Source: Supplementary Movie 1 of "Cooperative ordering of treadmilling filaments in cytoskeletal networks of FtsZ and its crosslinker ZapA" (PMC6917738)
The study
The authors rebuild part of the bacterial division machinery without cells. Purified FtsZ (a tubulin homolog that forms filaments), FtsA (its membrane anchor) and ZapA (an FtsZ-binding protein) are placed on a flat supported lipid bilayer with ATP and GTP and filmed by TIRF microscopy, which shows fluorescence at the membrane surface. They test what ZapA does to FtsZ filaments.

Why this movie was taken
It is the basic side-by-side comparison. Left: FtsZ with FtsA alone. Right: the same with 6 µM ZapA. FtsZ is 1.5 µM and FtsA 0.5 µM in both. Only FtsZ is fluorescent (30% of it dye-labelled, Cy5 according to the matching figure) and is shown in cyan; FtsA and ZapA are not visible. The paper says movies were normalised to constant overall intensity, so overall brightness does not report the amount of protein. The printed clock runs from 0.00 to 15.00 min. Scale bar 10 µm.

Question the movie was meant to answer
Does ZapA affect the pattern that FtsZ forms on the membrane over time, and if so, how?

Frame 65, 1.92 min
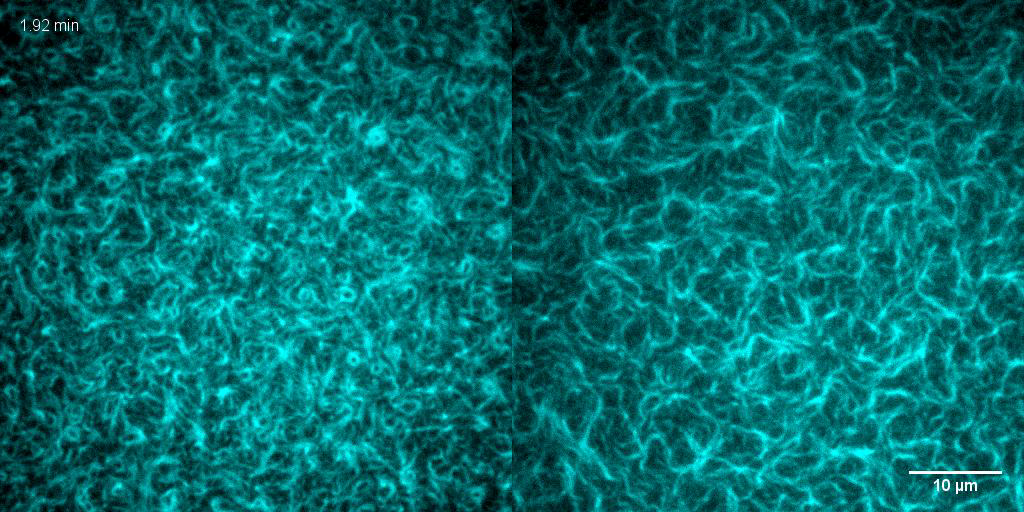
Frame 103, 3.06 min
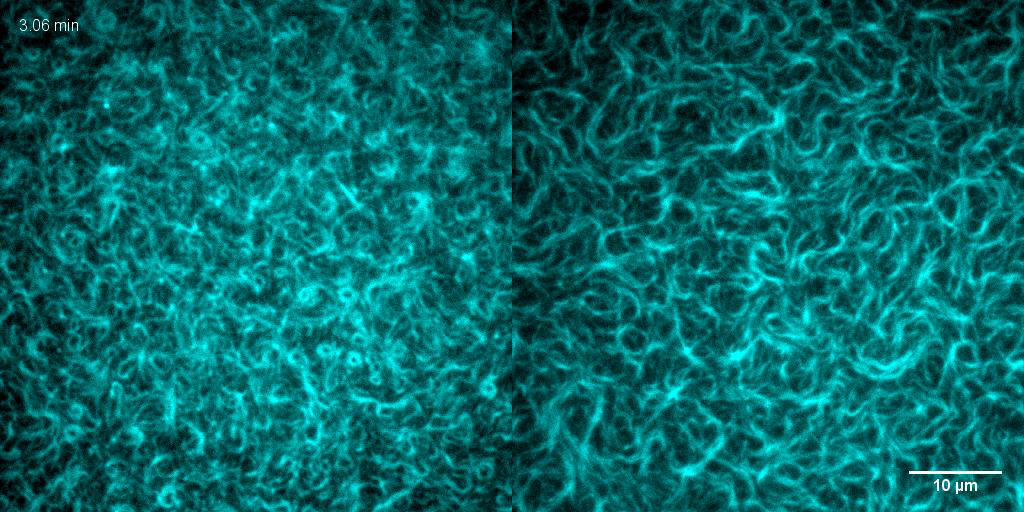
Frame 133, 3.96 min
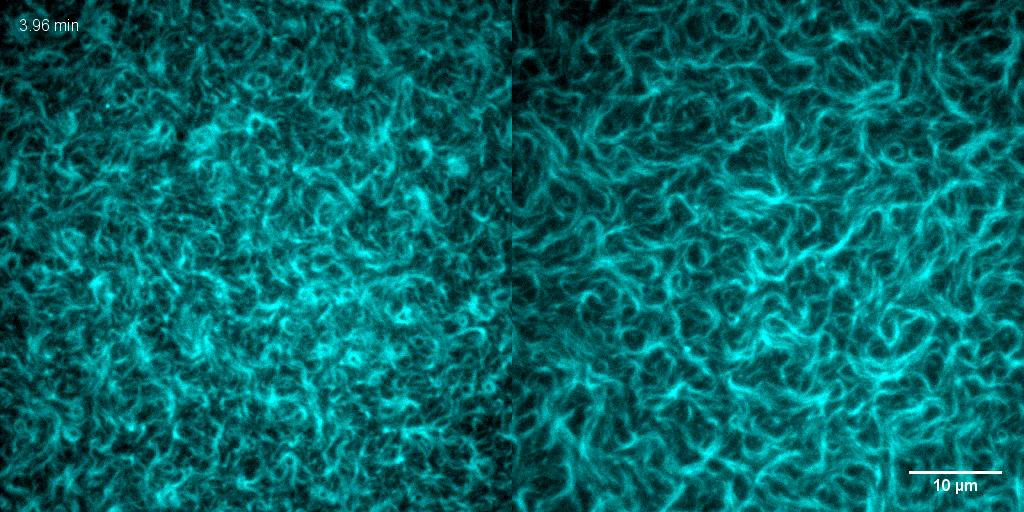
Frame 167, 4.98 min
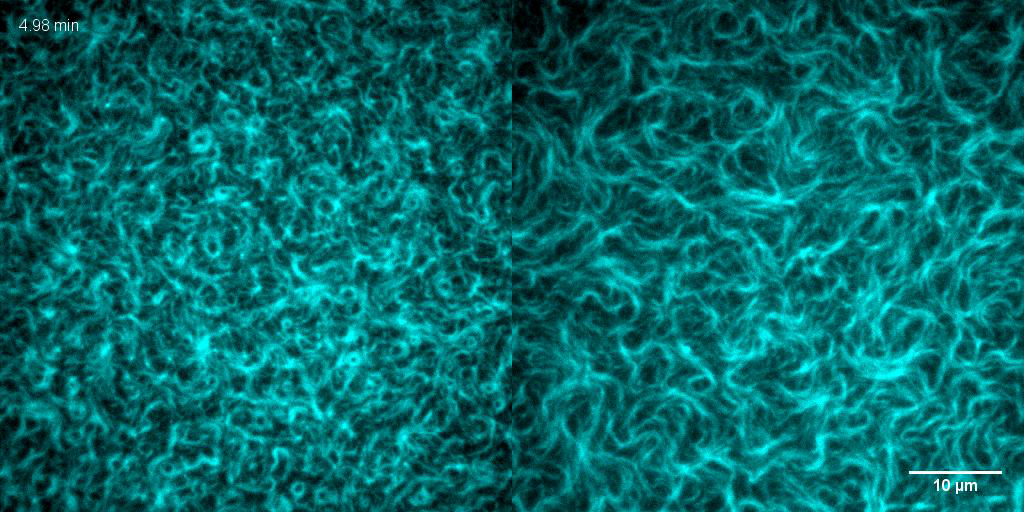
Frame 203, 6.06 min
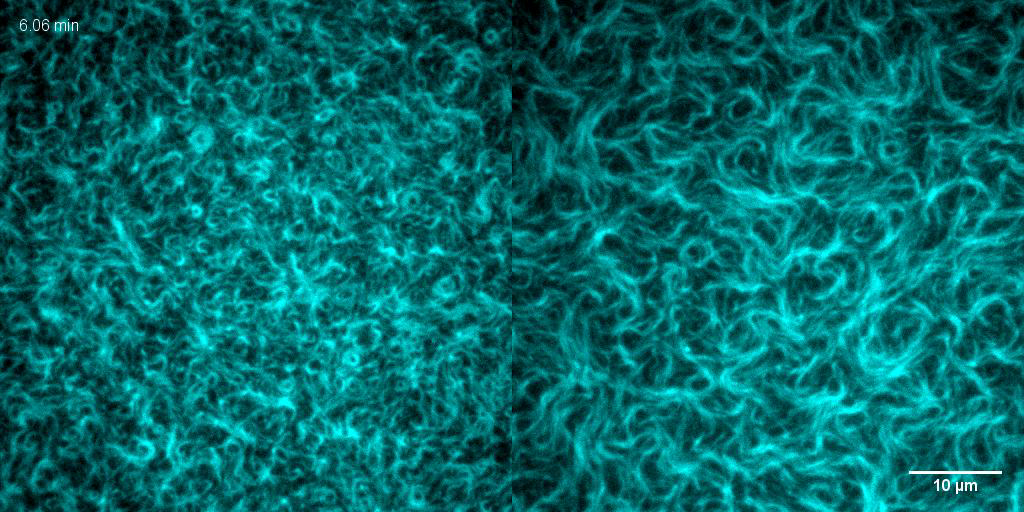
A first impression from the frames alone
The ZapA network keeps slowing after its local alignment has levelled off. From the notes' measurements: with ZapA the pattern half-time rises from about 1 min to about 2 min by 2–4 min, and exceeds 4 min after about 8.5 min. Alignment between strands a micrometre apart levels off by about 7 min. With FtsA alone, the half-time stays near 40–55 s throughout. Inference: alignment alone does not set the pattern's lifetime. Continued thickening, more bridges per filament pair, trapped defects or falling nucleotide could each add this slow ageing. ZapA binding itself is expected to be much faster than minutes, so something slower is limiting. The steady FtsA-alone pattern argues against simple GTP exhaustion, unless ZapA changes GTP consumption.

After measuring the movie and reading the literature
ZapA network slows while filament ends do not
In the one recording that follows it from the start, an FtsZ network with ZapA rearranges ever more slowly over a quarter of an hour, while its larger-scale order keeps growing and its filament ends show no clear change in speed.

FtsZ filaments treadmill: they gain subunits at one end and lose them at the other. ZapA crosslinks neighbours. Two limits come first. The slowing is seen in the single ZapA recording that follows a young network, and the one other independent ZapA movie, of unknown age, does not slow. And its cause cannot be tested here, because intensity was normalised and rising membrane density is hidden.

Within this recording the slowing is real. The half-time in the ZapA half rises from 0.8 to 4.2 min by a 9 min start and then outruns the movie. A constant fitted at short lags rises from 3.4 min at 3 min to 10.1 min at 13 min; FtsA alone rises only from 1.0 to about 1.5. Spatial bands, heavy blurring and added noise do not remove the rise. A focus change near frames 80-100 makes the early jump unreliable.

The contrast with alignment is overstated. At 1 um it is mostly finished by 7 min, but order at 2-3 um, correlation length and length scale go on rising, as do the paper's replicate curves. Whether lifetime lags behind order depends on the measure: correlation at a fixed lag saturates about as fast as the correlation length.

The useful addition is that front speed along bundles does not clearly change between 3 and 13 min. That argues against failing nucleotide supply, though the measure is approximate and reads higher than the paper's tracking.

The favoured account, inferred, is that thicker and longer-range bundles average over more filaments and act as reused tracks. Its support is mixed. Lifetime follows local length scale across tiles in 2 of 4 windows, the earlier two, and 1 um alignment in 0 of 4. Density and trapped whirls remain open.

Movie 3 proved to be this same recording, main frames about 121-221, so the paper's ZapA treadmilling example comes from the ordering phase and is no replicate. Movie 2, without ZapA, is short-lived and steady.

The paper reports ordering toward a steady state at about 15 min, longer lifetime and unchanged treadmilling, with one lifetime per experiment. Density-linked FtsZ ordering is also described elsewhere. Age-resolved slowing is a modest extension of the paper. The deciding test is lifetime, front speed and raw intensity against age in the deposited replicates.

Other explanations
1) Falling nucleotide or slower polymerisation: predicts slower fronts. Speed falls by at most a few per cent from 3.3 to 13.5 min; 4 mM ATP and GTP were added. About 7%; nucleotide was not measured. 2) Focus, noise or a pure width effect on the measure: contaminates the early jump; the later rise survives bands, blur and noise. About 5% for the late rise. 3) More FtsZ on the membrane with time: Methods say raw intensity rose before normalisation; not testable here. About 40% as a main contributor (overlaps with the best account). 4) Trapped whirls/asters or jamming: visible, not separated from bundling; about 25% as a contributor. 5) Alignment alone sets lifetime: 0 of 4 tile windows support it for 1 um alignment, but longer-range order does not saturate, so uncoupling from alignment is not established. 6) Photodamage: not excluded; the FtsA-alone field does not freeze.

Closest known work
Nearest: PMC6917738 (source, opened). Same: order and width rise with time, longer pooled pattern lifetime, unchanged treadmilling. Left as new: lifetime resolved by network age, and front speed at successive ages, in one recording. PMC11473364 (passages opened): treadmilling FtsZ orders over time by dissolving misaligned filaments, coupled to density; differs in having no ZapA and, in the passages read, no lifetime ageing. PMC10709145 (passages opened): FtsZ organisation changes with density at similar treadmilling speed; differs in varying concentration rather than age, no ZapA in the passages read. PMC12216130, PMC12754632, PMC12435895: not opened, abstracts in search only; Zap binding and crosslinking.

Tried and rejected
Against my reading: (a) Movie 6 slows not at all, C at 1 min 0.78 to 0.72. (b) Tile link with length scale absent in the two late windows, and alignment link slightly negative in all four. (c) FtsA alone also slows, constant 1.0 to about 1.5 min. (d) Correlation at a fixed 1 min lag saturates with tau about 6 min, like the correlation length (5.6 min), whereas t75 is nearly linear: 'lifetime lags order' depends on the measure. (e) The first ZapA speed window is unusable (one lag gave 0; others 70-90 nm/s), and apparent speed drops with lag (82 to 65), so it is not a pure speed. Correlated motion in the lag-4 peak also weakens slightly, 0.107 to 0.084. (f) My speeds exceed the paper's 48-53 nm/s and differ between fields (left 95, Movie 2 78, ZapA 65, Movie 6 76). The left/right difference may be preparation or frame interval, so only the trend with age is used. Rejected: Movie 3 as a replicate. A check returned nothing and was rerun as a check.

